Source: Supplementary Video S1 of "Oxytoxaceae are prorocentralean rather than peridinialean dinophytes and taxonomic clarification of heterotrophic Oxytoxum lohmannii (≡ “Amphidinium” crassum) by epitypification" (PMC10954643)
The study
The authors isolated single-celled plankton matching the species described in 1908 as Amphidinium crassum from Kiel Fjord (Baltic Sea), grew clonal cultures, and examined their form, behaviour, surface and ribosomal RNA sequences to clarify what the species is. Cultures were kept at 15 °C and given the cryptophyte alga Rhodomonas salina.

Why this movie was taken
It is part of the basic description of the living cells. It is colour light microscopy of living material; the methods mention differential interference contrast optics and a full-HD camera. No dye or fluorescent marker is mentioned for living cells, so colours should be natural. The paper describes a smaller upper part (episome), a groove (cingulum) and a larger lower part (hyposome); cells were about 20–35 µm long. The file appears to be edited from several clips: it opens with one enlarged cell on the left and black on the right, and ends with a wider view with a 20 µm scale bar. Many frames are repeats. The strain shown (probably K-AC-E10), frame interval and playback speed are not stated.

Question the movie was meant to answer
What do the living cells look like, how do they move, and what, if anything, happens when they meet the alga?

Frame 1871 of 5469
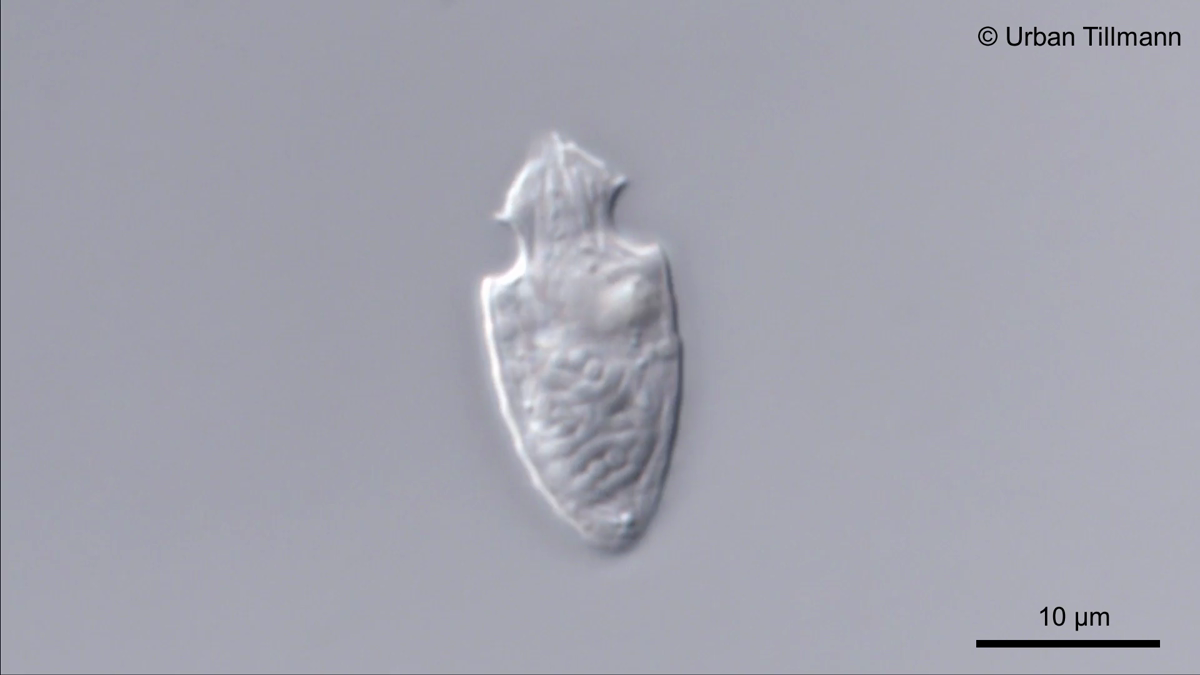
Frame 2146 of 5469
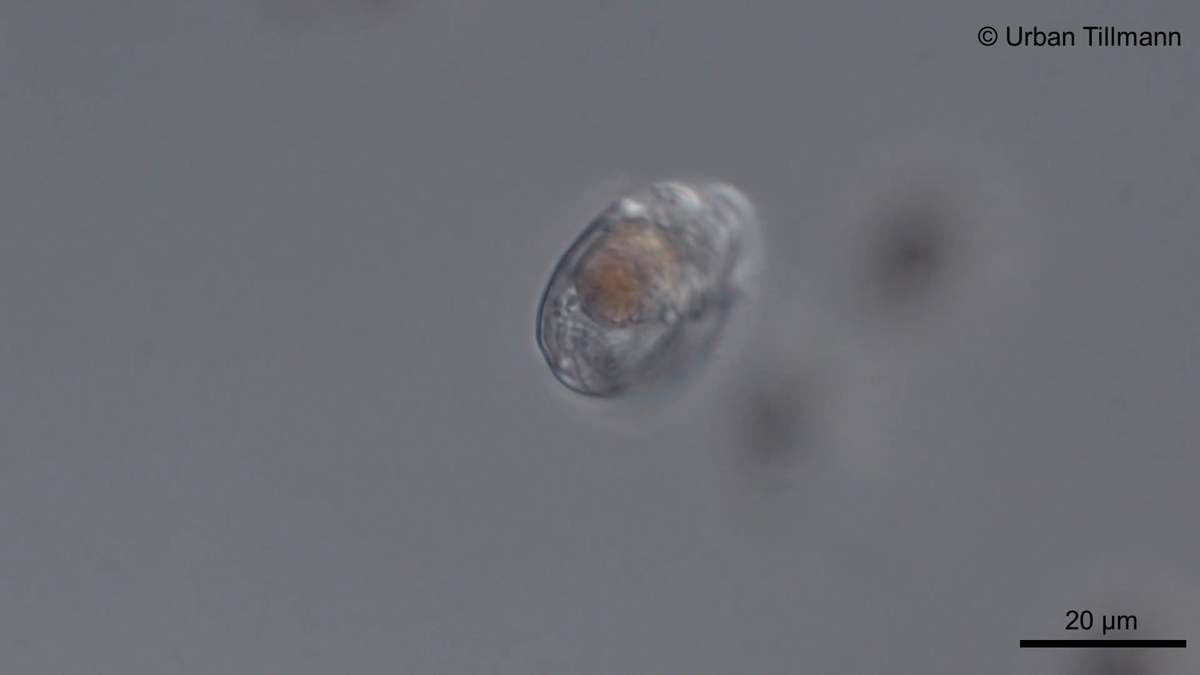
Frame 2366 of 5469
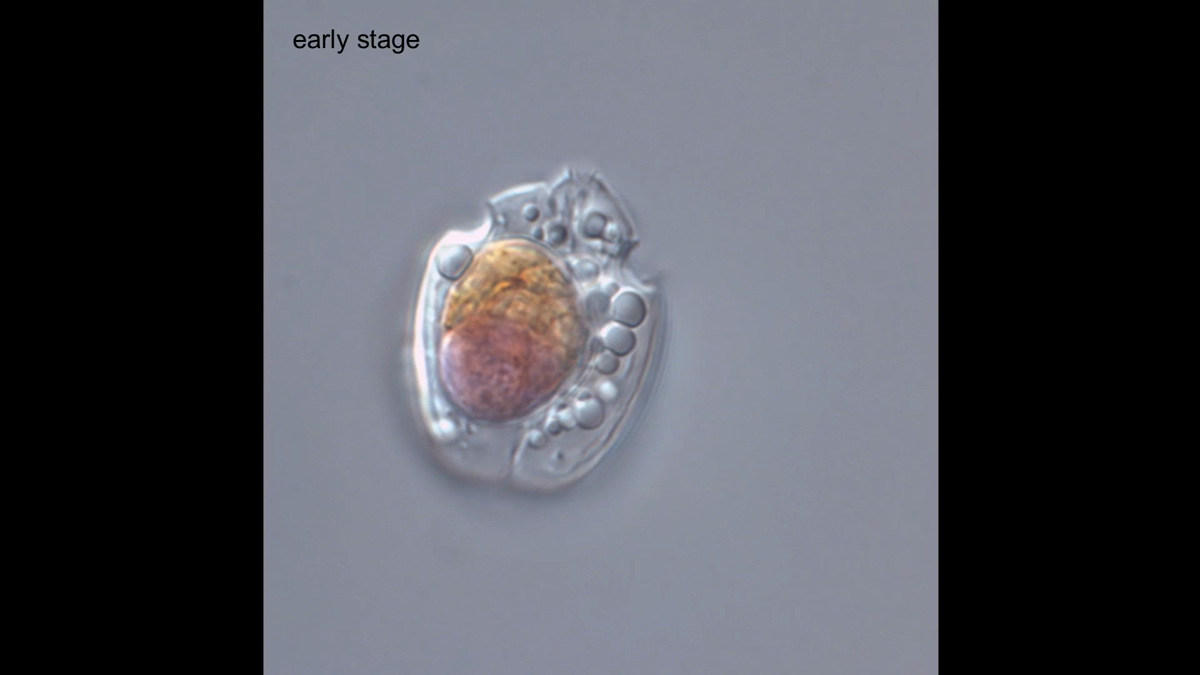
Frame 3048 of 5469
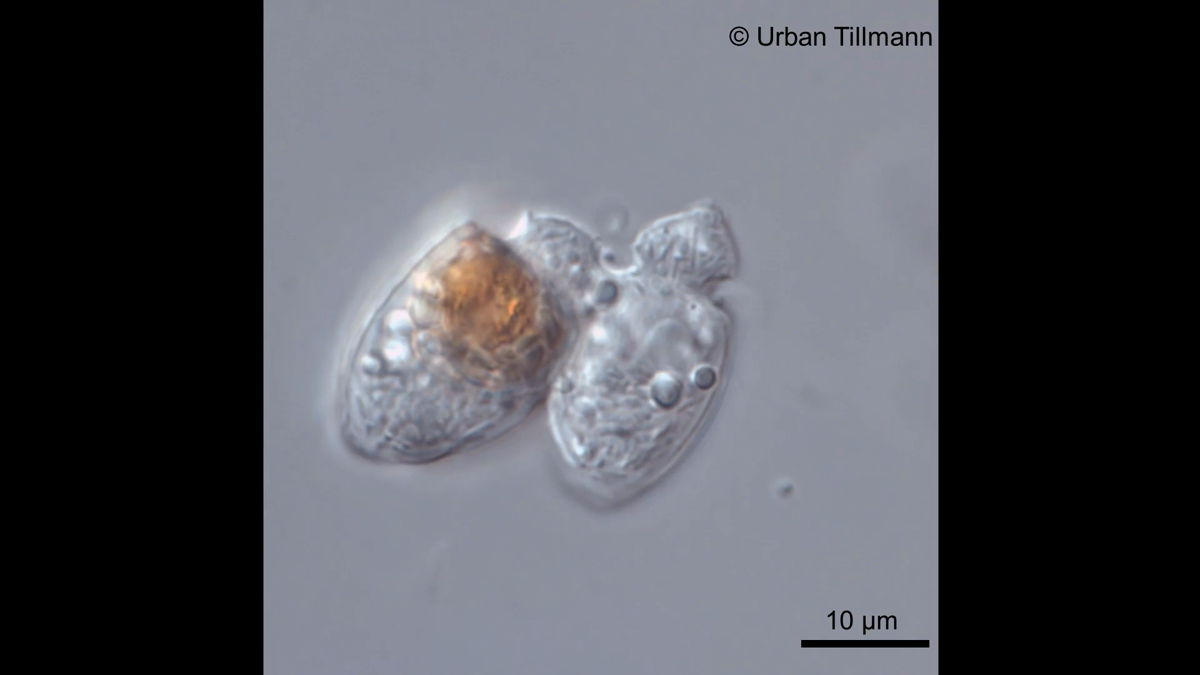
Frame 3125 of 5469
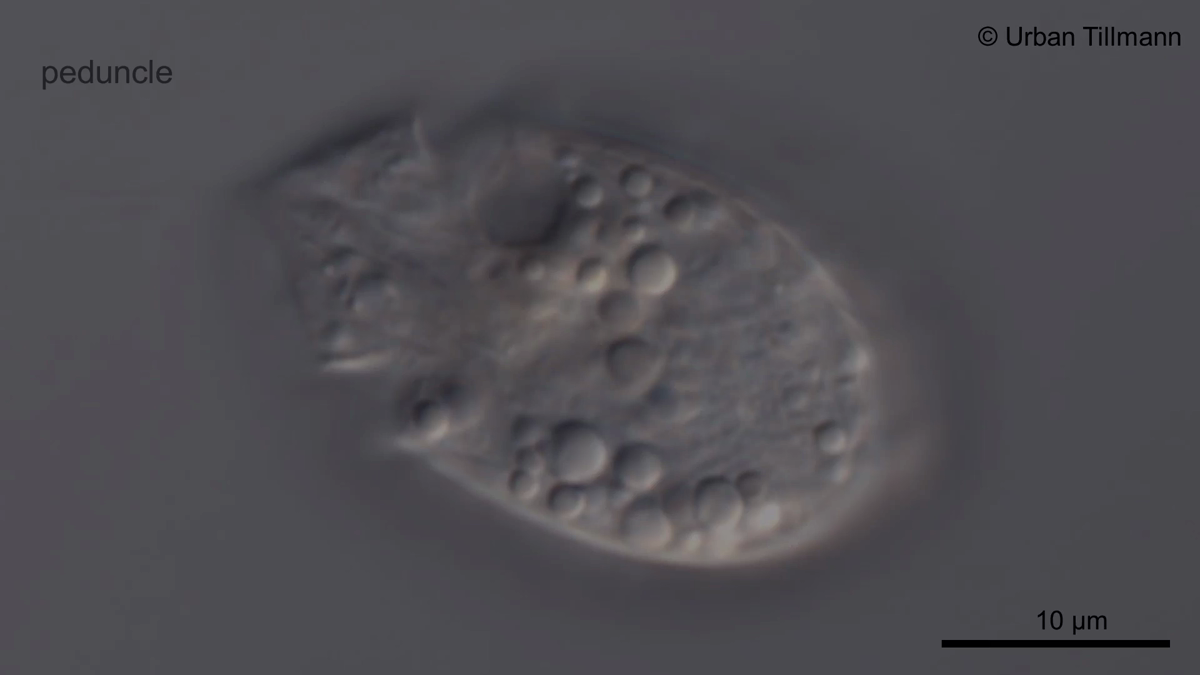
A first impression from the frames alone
The whole food vacuole goes to one daughter. Frames: in every joined pair (2183, 2339, 2962, 3048) all pigment lies in one lobe. The lobes at 2339 are similar in size, and the other lobe holds only colourless contents. The vacuole is not cut, even though these cells carry meals up to about half the cell's width. Inference: sisters may begin life in very different nutritional states, and the slim pigment-free cell at 1715-1871 may be such an unfed daughter. A clone could then contain both hungry and full cells without any difference in prey supply. No single pair is followed to separation, so this rests on several separate cells.

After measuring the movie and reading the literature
Dividing predator leaves its meal to one daughter
In all seven dividing cells examined of this single-celled marine predator, the one coloured food mass lay whole in one half, although no pair was followed to separation and the other half was not shown to be hungry.

What could not be tested comes first: no pair is filmed to separation, no cell is followed through furrowing, and the daughters' later feeding is not shown. What can be tested is where the visible food lies while cells divide.

This small predatory dinoflagellate swallows whole cryptophyte algae and keeps them in a large coloured food body above the nucleus. The division section, starting at about frame 1981, holds five separate specimens: two swimming pairs, an early furrowing cell, a very large cell and a late pair. In 5 of 5, and in 2 of 2 further cells in Fig. 1, the pigment is one mass on one side.

The strongest case is the late pair, filmed through focus. In 15 of 15 sampled frames the bearing lobe had about 12,000-14,000 pigment pixels and the partner at most 43, even when the partner was sharp. One measurement first spoke against the claim: in the second swimming pair the threshold also marked reddish patches, three times on the partner. A shape test showed them to be thin bright crescents along the upper-right outline, whichever lobe lay there, as optical edge fringes would.

The simplest explanation is that one large undivided food body must end up on one side of the furrow. The mechanism is untested, and seven specimens picked by the author do not give a population frequency. Some undivided cells seem to hold two joined masses and might divide differently.

The hungry-sister idea is not shown. The pigment-free half carries many refractile droplets of unknown content, and in two cases a hyaline area that may be a pusule or spent food. The slim cell offered as an unfed daughter has a pale body at the food site, and the authors explain slender cells by starvation. Unequal inheritance could add to that range of shapes within a clone; this is inference.

The paper pictures the pattern in Fig. 1V-X without stating it; the other relevant figures and the supplement add nothing on food inheritance. The principle is known: in another dinoflagellate a swallowed cryptophyte nucleus goes to one daughter, likewise in a ciliate, and a single phagosome in macrophages. What remains new is this case.

A weaker lead: in 4 of 4 scorable specimens the food lay with the blunt episome, the sister keeping the apex. That is not significant (0.125), and the large cell may contradict it. Scoring 20 or more pairs, blinded, and timing first captures by separated sisters would settle both questions.

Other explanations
1. Second pigmented body hidden at another depth. Test: through-focus series. Negative for the late pair; other pairs were sampled at fewer depths. About 5%.

2. Colourless, largely digested food in the partner. For: a round hyaline area near the food site in the late partner (2981) and in Fig. 1X right. Against: the paper calls such areas below the cingulum presumably a pusule. No test possible without a stain. About 20%; it would restrict the finding to coloured food.

3. More than one food body per cell, which could be shared out. For: the inclusions in Fig. 1A and 14C look like two joined or overlapping masses. Against: each of the 7 dividing specimens shows one mass. Such cells may divide differently; not filmed.

4. Fusing gametes. Against: the early specimen is one cell with a shallow posterior furrow, the oblique episome split fits the SEM division stages (Fig. 5K-L), and the authors label it division. About 3%; the swimming pairs alone would not exclude it.

5. Selection of pairs by the author. Cannot be tested.

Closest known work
Nearest: PMC7490267 (opened). In the dinoflagellate Nusuttodinium aeruginosum an ingested cryptomonad nucleus passes to only one daughter; the other stops enlarging its kleptoplast and later digests it. Same: dinoflagellate, cryptophyte prey, one body to one daughter. Differs: a retained nucleus, not a digestive food body, and the kleptoplast itself is divided.

PMC5359308 (opened): in the ciliate Mesodinium rubrum the enlarged captured prey nucleus goes to one daughter.

PMC2535564 (opened): in macrophage-like cells, formation of a single phagosome gives all-or-none distribution and one clean daughter. Same geometry, different cell and cargo.

PMC5426790 (opened): Dinophysis shares many kleptochloroplasts almost equally, a contrast.

PMC5538715, PMC6843895 and PMC2873486, opened: nothing on which daughter gets the food body in the passages read.

What is left as new: the description of this pattern for the digestive food body of this species, 7 of 7 dividing specimens, visible in but not stated by its own paper. Ten searches found no report (open-access titles and abstracts only, so older literature may hold one).

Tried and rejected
Rejected: slim cell as unfed daughter. Rejected: hidden pigment in the late partner. Rejected: the second reddish components in pair B/C as food, since they are edge crescents. Failed: area of the two late lobes, and the first automatic crops, which found the scale bar (repeated). Not used: the reddish-to-yellow change between 2191 and 2251 as proof of two pairs. Not claimed: side bias relative to the apex.

